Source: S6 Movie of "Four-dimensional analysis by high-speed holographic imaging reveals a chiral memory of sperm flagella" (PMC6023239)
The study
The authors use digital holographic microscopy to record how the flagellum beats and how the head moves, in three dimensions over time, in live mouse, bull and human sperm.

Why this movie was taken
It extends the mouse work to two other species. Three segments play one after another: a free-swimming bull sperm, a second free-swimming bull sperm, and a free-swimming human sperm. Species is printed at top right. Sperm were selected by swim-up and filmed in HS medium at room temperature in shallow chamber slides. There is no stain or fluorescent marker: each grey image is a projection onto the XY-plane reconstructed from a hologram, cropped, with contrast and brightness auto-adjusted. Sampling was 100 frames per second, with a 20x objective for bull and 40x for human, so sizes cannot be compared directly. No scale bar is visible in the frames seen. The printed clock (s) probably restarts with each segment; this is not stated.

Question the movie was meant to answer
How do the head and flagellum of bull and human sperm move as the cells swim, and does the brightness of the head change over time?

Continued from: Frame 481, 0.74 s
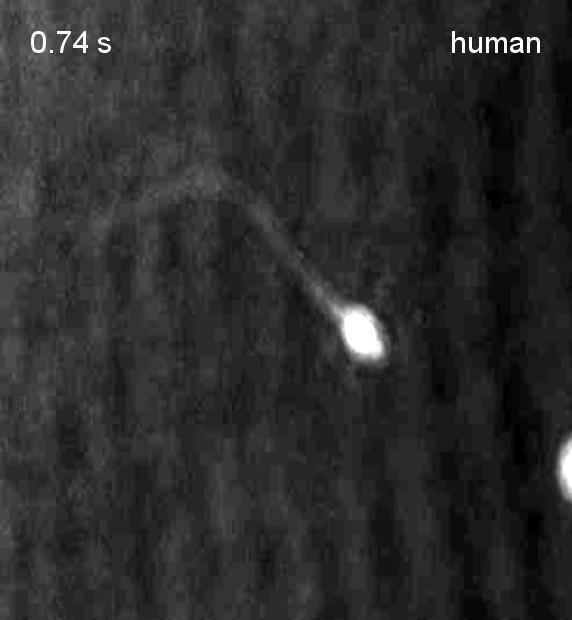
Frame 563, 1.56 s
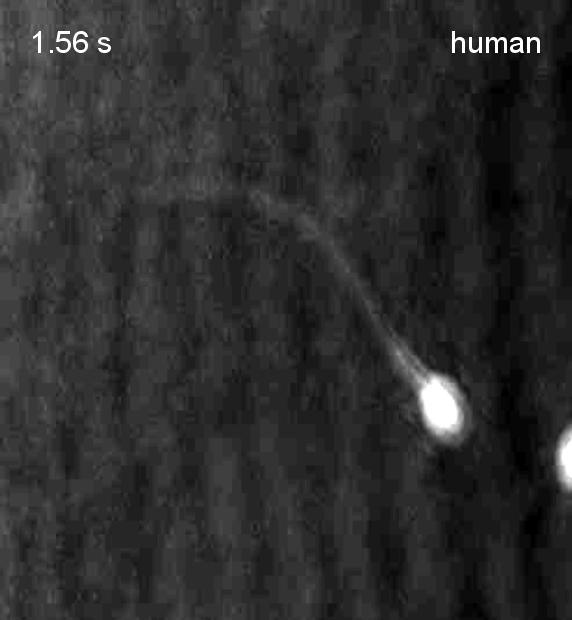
The human sperm keeps turning large side-swings into slow forward progress. At 0.74 and 1.56 s the flagellum has nearly the same shape, yet the head has moved by almost two head lengths. Comparing similar postures separates progress from swinging better than the earlier figure did. For a typical 5 µm head this is roughly 10 µm/s, ignoring depth. Progress is uneven: from 1.42 to 1.56 s the head sweeps sideways by about one head length with almost no forward gain. Opposite bends along the flagellum at 0.88 and 1.30 s fit a dynein-driven travelling wave.

The head keeps flashing at intervals near 0.13 s: its core swells or throws streaks around 0.78, 0.90, 1.04, 1.16, 1.26 and 1.52 s, and weakly near 1.38 s. At 1.04 s it is also narrow, as an edge-on head should be, but at 0.90 and 1.26 s it is not, so edge-on turning is only part of the explanation.

The outline is round around 0.84–0.96 and 1.28–1.32 s, when the midpiece swings to the same side, and oval otherwise. Outline thus follows the slow swing of about 0.4 s and brightness a rhythm three times faster, which points to tilt and roll acting together.

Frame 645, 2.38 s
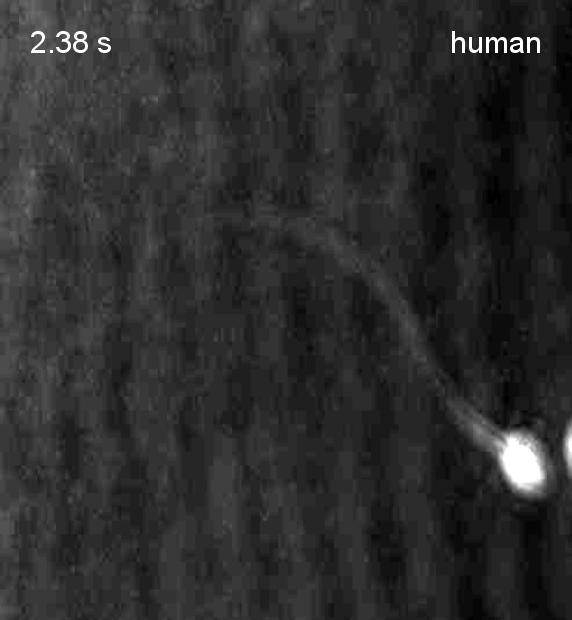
The human sperm swims with a repeating pattern, and its head keeps changing shape in step with the large swing. The flagellum and head return to closely similar postures at 1.56, 1.98 and 2.38 s, and again at 1.70 and 2.10 s, so the swing repeats about every 0.4 s. This is slower than the beat itself, because smaller swings ride on it. Between matched postures the head gains about 0.8 head lengths, or 1.6 over the whole interval, close to its earlier pace. The dynein-driven wave thus gives steady net thrust beneath the large side-swings.

The head flashes near 1.64, 1.76, 1.90, 2.02, 2.16 and 2.32 s, about three times per swing. A beat of roughly 6–7 Hz on a cell rolling about four times per second would give both rhythms: two flashes per roll, near 8 Hz, and a slow projected swing at the difference of the two rates, near 2.6 Hz. Human sperm are known to roll 7.8 ± 2.7 times per second, and roll adds its own frequencies to a projected beat (PMC8249298). Counting the slow swing as the beat would therefore mislead.

The head is again roundest when the midpiece swings to one side (1.66–1.70 and 2.06–2.12 s), and narrowest at the opposite extremes. The sperm nears its neighbour without visible contact.

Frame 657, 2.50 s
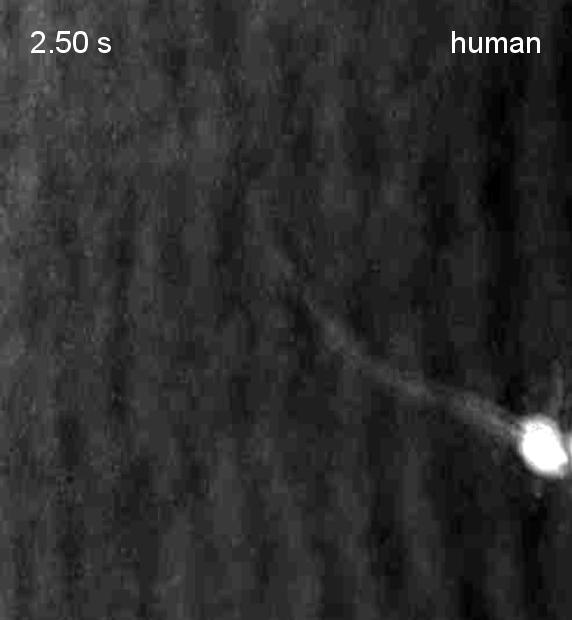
The human sperm's flagellum sends a bend from the neck region toward the tip, and its head changes view as the front end swings. At 2.40 s the bend sits behind the midpiece. By 2.50 s it has moved roughly twice as far from the head and an opposite bend is forming nearer the neck, probably as dyneins on the other side of the axoneme take over. The midpiece swings by about 25° until 2.46–2.48 s, then starts back, while the head gains only about 0.4 head lengths.

Bends to the same side have started behind the head near 2.22, 2.36 and now 2.50 s, so one beat takes about 0.14–0.15 s, or nearly 7 Hz. The flagellum has not regained its 2.38 s shape by 2.50 s because less than one beat has passed and the cell has also turned.

The head swells with bright streaks at 2.42–2.44 s, on time for the next flash about 0.12 s after that of 2.32 s, though interference from the neighbouring head, now almost touching in projection, could contribute. It is round at 2.44–2.48 s and more oval by 2.50 s, again tied to the side of the swing. Regular flashes favour rolling, but one projection cannot separate full turns from wide rocking.

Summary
Sperm swim because dynein motors slide the axoneme's microtubules. Resistance at the base turns sliding into bends that travel toward the tip, while their side forces swing the head.

The first bull sperm swam head-first out of the field (0.00–1.75 s). Its head flared about every 0.2 s, and at most flares the flagellum looked straight; the midpiece swung widely to alternate sides between flares. This fits a roll of about 2.5 turns per second. Its beat was near 10 Hz, with cycles of about 0.08 s between 1.54 and 1.66 s. It lunged at 1.60 s but only pivoted at 1.62 s, so thrust pulsed within the beat.

The second bull sperm (0.00–1.97 s) followed one circular arc, its axis turning steadily at 60–70° per second. It beat near 16 Hz, kept its head broad and bright, and did not visibly roll.

The human sperm (0.00–2.50 s) made large head swings every 0.4 s but slow progress, about 0.8 head lengths per swing. Its beat was probably 6–7 Hz, and its head flashed about 8 times per second.

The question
The movie largely answers this. Head swinging and travelling flagellar bends are clear in both species (first bull 1.54–1.66 s, human 2.20–2.50 s).

Brightness changes rhythmically in two of the three heads. The first bull head flares near 0.14, 0.34, 0.54, 0.73, 0.96, 1.16, 1.34, 1.52 and 1.70 s, while neighbouring bodies stay constant. This fits a flat head turning edge-on twice per roll, as described in mouse sperm (PMC4354980). The human head flashes every 0.13 s, seen as a swelling saturated core, while its neighbour shows no such rhythm; two flashes per roll would mean about four turns per second. The second bull head shows no flares.

Single projections cannot give the direction of roll, separate full turns from face-to-face rocking, or measure depth. Saturation prevents exact human brightness, and the clock label hides the first bull head late on.

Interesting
1. The first bull sperm carries a bright spot near the midpiece end, where bends repeatedly form, and the second lacks one. It may be a retained cytoplasmic droplet (moderate confidence). A membrane dye with a mitochondrial stain would identify it; comparing beats with and without spots would test whether it alters bending. A second spot, near the far end of the tail, lights up only around head flares (0.16, 0.36, 0.56, 1.52, 1.70 s), probably where the tail runs along the viewing axis.

2. The second bull sperm arcs without rolling, while the first rolls and shows no comparable arc. Rolling may average out an asymmetric beat and straighten the path, as reported for bull sperm (PMC8387022; moderate confidence here, one cell each). Three-dimensional tracking of many cells could correlate roll rate with path curvature, including at different distances from the chamber wall.

3. The human head's outline follows the slow 0.4 s swing, but its flashes come three times faster. A 6–7 Hz beat on a cell rolling four times per second would give both rhythms, the slow swing being their difference (moderate confidence). Unsaturated holograms measuring head angle and flagellar shape in three dimensions, at varied viscosity, would test this and show whether the outline reflects tilt or roll.

